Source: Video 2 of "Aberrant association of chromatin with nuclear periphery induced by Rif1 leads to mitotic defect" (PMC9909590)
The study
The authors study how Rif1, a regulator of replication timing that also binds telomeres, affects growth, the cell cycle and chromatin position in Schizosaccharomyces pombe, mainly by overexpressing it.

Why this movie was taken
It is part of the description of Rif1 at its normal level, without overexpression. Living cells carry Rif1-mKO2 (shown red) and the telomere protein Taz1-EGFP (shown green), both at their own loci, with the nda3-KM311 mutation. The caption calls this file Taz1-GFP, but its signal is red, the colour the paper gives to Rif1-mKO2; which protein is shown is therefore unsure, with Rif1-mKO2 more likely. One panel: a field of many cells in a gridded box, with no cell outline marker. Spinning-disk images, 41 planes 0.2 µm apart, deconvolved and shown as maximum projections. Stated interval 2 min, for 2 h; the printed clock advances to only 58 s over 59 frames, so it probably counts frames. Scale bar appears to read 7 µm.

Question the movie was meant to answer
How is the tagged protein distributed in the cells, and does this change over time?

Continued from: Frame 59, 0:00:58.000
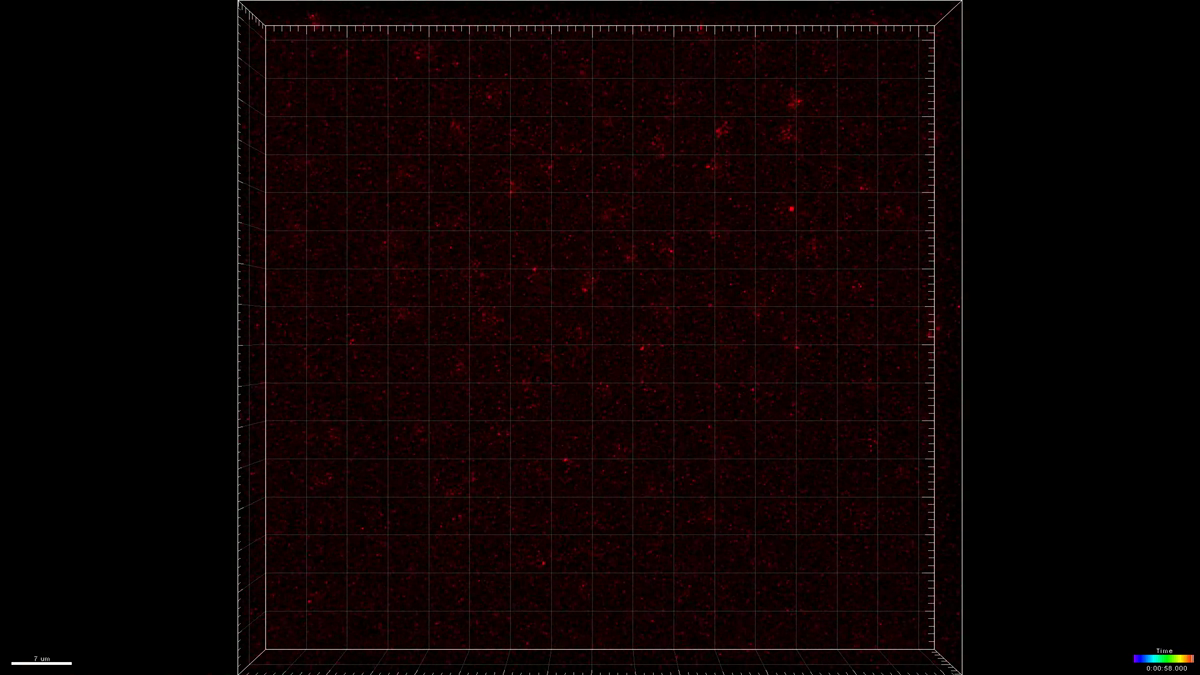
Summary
Most signal patches are nuclei carrying native-level protein, almost certainly Rif1-mKO2, in one to three bright foci within a weaker haze. The companion Taz1 recording of the same field marks the main foci as telomere clusters. In other work Taz1 recruits Rif1 there (PMC4811881), and Rif1 near late origins recruits PP1 to delay firing; the haze would fit such chromatin binding, but noise contributes.

Times below are clock readings, one unit being about 2 min at the stated interval. At least fifteen nuclei divide: seven between 0:00 and 0:20, three more by 0:31, four between 0:35 and 0:38, and one from 0:42 to 0:45. A sixteenth probably divides at 0:58. Daughters usually reach 6 to 9 µm apart. Some late divisions are faint in Rif1 and clear only in Taz1. Spindles therefore worked throughout, so the nda3 block was not holding these cells. From about 0:42 to 0:51 upper-right cells slid inward together, probably passively, then largely stopped. At 0:58 foci and haze persisted, but fewer nuclei stood out.

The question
The movie answers this for distribution, less well for amount. Rif1 is concentrated in nuclei as telomeric foci within haze; 0:00 shows this best, when about nine in ten Taz1 spots carry Rif1, and upper-right nuclei at 0:50 and 0:58 still show it. No new population-wide pattern appears. The main change is with the cell cycle: foci break up as nuclei divide, the protein is shared between daughters, and foci later return in some of them. The two early divisions measured keep roughly the parent's total signal. Rif1 at telomere spots fades by about 80% over the movie, probably mostly by bleaching, since nuclei sliding in from outside the field at 0:48 to 0:50 are brighter than residents. Single-nucleus flicker late in the movie is therefore unreliable. Nuclear-envelope contact stays unproven.

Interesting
1. Rif1 foci dim as nuclei divide (0:07 to 0:16) because telomere clusters come apart. Taz1 goes from a few bright spots to many dim ones just before separation, as reported elsewhere (PMC10662949), and summed Rif1 is nearly conserved. My confidence is fairly high; a small release of Rif1 is not excluded. Summed intensity with a spindle marker and unbleached controls would test it.

2. Some nuclei draw Rif1 and Taz1 into a single tight spot, which loosens and then divides (bottom at 0:00; upper left at 0:13 and 0:23; left edge at 0:22; upper left at 0:34 to 0:37). Telomeres may gather fully shortly before mitosis. My confidence is moderate, since other tight spots persist without dividing. A spindle pole body marker would time it.

3. In several nuclei Rif1 foci change while Taz1 stays bright (central nucleus, 0:45 to 0:58; right of centre, 0:55 to 0:57). Rif1 may exchange on a stable telomere cluster, or a bleached signal may flicker. My confidence is low. Photobleaching recovery of Rif1 in immobilised cells would decide it.

